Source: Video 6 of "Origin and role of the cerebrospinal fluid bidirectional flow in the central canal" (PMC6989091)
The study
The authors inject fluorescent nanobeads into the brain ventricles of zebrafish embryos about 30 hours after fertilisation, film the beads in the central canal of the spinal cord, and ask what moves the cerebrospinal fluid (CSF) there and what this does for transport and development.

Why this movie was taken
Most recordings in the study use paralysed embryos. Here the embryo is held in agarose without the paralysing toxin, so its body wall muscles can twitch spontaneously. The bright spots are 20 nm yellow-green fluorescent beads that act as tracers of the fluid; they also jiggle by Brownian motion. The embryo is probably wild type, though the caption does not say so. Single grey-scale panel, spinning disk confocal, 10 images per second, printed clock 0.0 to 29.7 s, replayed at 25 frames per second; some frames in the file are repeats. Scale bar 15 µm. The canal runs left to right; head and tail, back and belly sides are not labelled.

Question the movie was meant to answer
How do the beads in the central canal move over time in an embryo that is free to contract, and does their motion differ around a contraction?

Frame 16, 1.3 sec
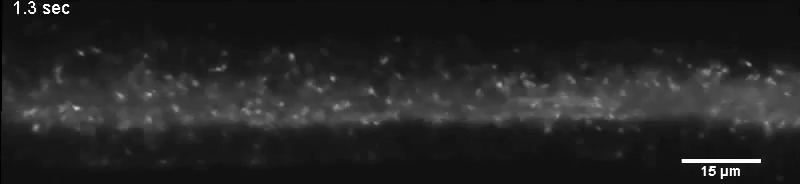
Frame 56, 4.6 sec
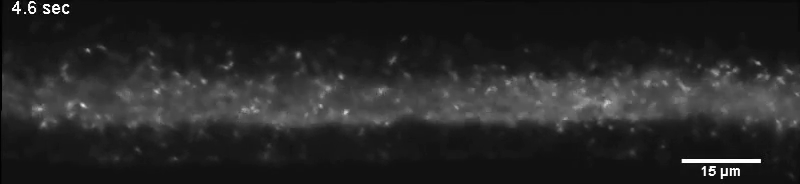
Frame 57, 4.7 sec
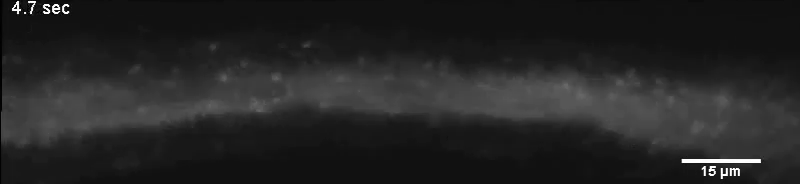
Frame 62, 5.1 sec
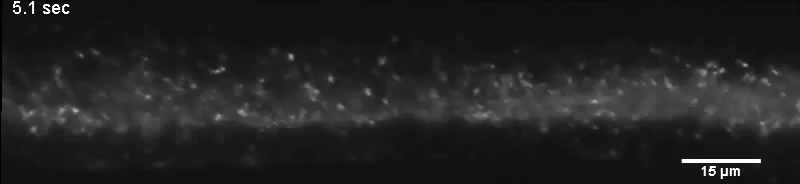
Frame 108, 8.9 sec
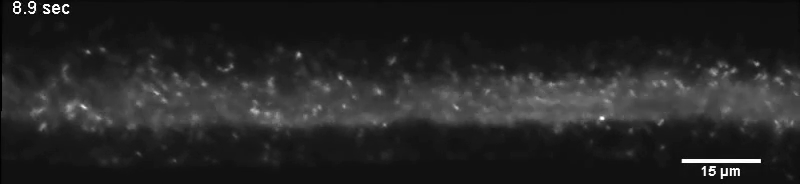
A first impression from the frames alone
CSF surge size is not set by the local tissue offset: similar offsets carry different flow. Seen, as approximate readings from the close-ups and noted speeds: after the first twitch, flow falls with the remaining axial tissue offset, from about 15 to 6 µm/s as the offset falls from nearly 2 to about 0.7 µm. At 16-18 s, offsets of only about 0.7-1 µm go with about 16-18 µm/s, and at 29.7 s about 0.5 µm goes with 8-10 µm/s. The brief last twitch leaves little creep but a clear surge. Inference: the store that drives the flow is not this stretch of trunk but probably a compliant compartment elsewhere (ventricles or distant canal) that can be loaded separately and perhaps cumulatively by a burst.

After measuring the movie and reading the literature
Spinal fluid surge only loosely follows local tissue recoil
After a zebrafish embryo twitches, the fluid in its spinal canal surges and then slows roughly in step with the nearby tissue creeping back, but in a second embryo one of four surges began in the opposite direction although the tissue recoiled the same way, so local recoil alone does not set the flow.

Two limits come first. Depth could not be matched: fixed-bead patterns at matched offsets correlate 0.84-0.85 on the right and 0.45 on the left, against 0.99 for neighbouring times. And no fluid store is in view, so the first reader's distant compartment is untested.

When this embryo twitches, tissue shifts left along the canal, the image blurs, and beads then stream left while the tissue creeps back. The tissue part is sound. With repeated frames removed, fixed beads are displaced left after all six events and return toward one resting position.

The flow contrast has the right direction but was overstated. Fast beads run at 18-23 µm/s at 16-18 s, with tissue 0.7-1.0 µm from rest. At similar offsets a bead ran at 14 after the first twitch and 19 after the second, so the quoted 6 is one end of a broad spread. A correlation measure checked on injected speeds gives a matched whole-lumen excess after the burst over both long single-twitch recoveries, 2 of 2: 4.0 µm/s [0.2, 6.0] and 6.0 [4.0, 8.8]. These rest on three and two blocks of frames. Against it, the mid-lumen excess over the first twitch includes zero in the wider range, one mid-lumen bin shows no difference, and the last twitch is not separable.

The stated refutation, one curve for all recoveries, is nearly met: offset alone explains 75% of the variance, recovery-specific slopes 83%, time since the last twitch 77%. This movie cannot separate tissue position from elapsed time.

Video 7 gives better evidence. Tissue creeps the same way in 4 of 4 recoveries, but flow starts rostral in 1 of 4. Two measures agree: -6.7 µm/s [-9.6, -2.2], and leftward paths from 7 of 9 starting positions against 1 of 9 in each other recovery. The reversal lasts about ten frames and later windows are mixed. So, in one embryo, the direction of local recoil did not fix the direction of flow.

Most of that belongs to the source paper. It reports flow in either direction, no correlation of direction with contraction direction or strength, and a proposed change in ventricle volume; Figure 5E shows the scatter, and Figure 6 only long-range transport. I did not find flow set against residual tissue offset, or burst loading.

Cumulative loading stays possible but rests on one burst. Single beads were as fast before the fifth twitch as after it, although ensemble flow was lower before, and summing equal twitches fits no better than counting from the last one. I judge this a modest extension of a published result.

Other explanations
1. Local offset sets the flow; the apparent excess is depth or few beads. About 20%. FOR: one-curve fit 75%; equal mid-lumen bins; plane not matched. AGAINST: the Video 7 reversal in 1 of 4 recoveries.
2. A distant store loaded cumulatively by the burst. About 15%. FOR: matched excess after the burst; flow after the fourth event is lower than after the fifth at matched offset, whole lumen 11.3 vs 16.1, difference 4.8 [0.8, 9.6], frame-resampled. AGAINST: single-bead speeds before and after the fifth twitch are alike (26 and 24 at offset 1.53); summed equal kernels fit 75%, time since the last twitch alone 77%; one burst only.
3. Creep rate sets the flow. Not separable: linear creep 32%, log creep 62%.
4. Cilia alone. Rejected for the surge: net flow is near 0 before the first twitch and 2-3 µm/s late in the long recovery, against 9-26 in the first second after twitches.

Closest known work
PMC6989091 (opened, source) is nearest: same movies, surge and decay, both flow directions, no link of direction to contraction direction or strength, ventricular source proposed. What is left: flow set against residual tissue offset, and a tentative burst excess.
PMC6345627 (Olstad et al.; tried, not in the open collection): known only through the source's citation for contraction-driven ventricular flow.
PMC6143598 (opened, passages): canal flow in paralysed embryos; contraction responses of CSF-contacting neurons; no recoil measurement in passages read.
PMC4915066 (opened, passages): ventricular CSF movement in anaesthetised fish; body contraction not tested in passages read.
PMC8261947 (opened, passages): review; only its reference list matched.

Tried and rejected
Strict bead linking found almost no moving beads, its tolerance being below their Brownian jitter; its null is not counted. Row-wise speed scoring was dominated by static or slow beads. Looser automatic tracking was noisy with false rightward tracks. The first tissue match clipped at 2.66 µm; widened in a check. The first Video 7 tissue trace had mistracked points, replaced; its 'noto' window read 0.00 throughout (probably the printed label) and is ignored. Left-of-centre ensemble flow in Video 6 was not used because the plane changed most there.

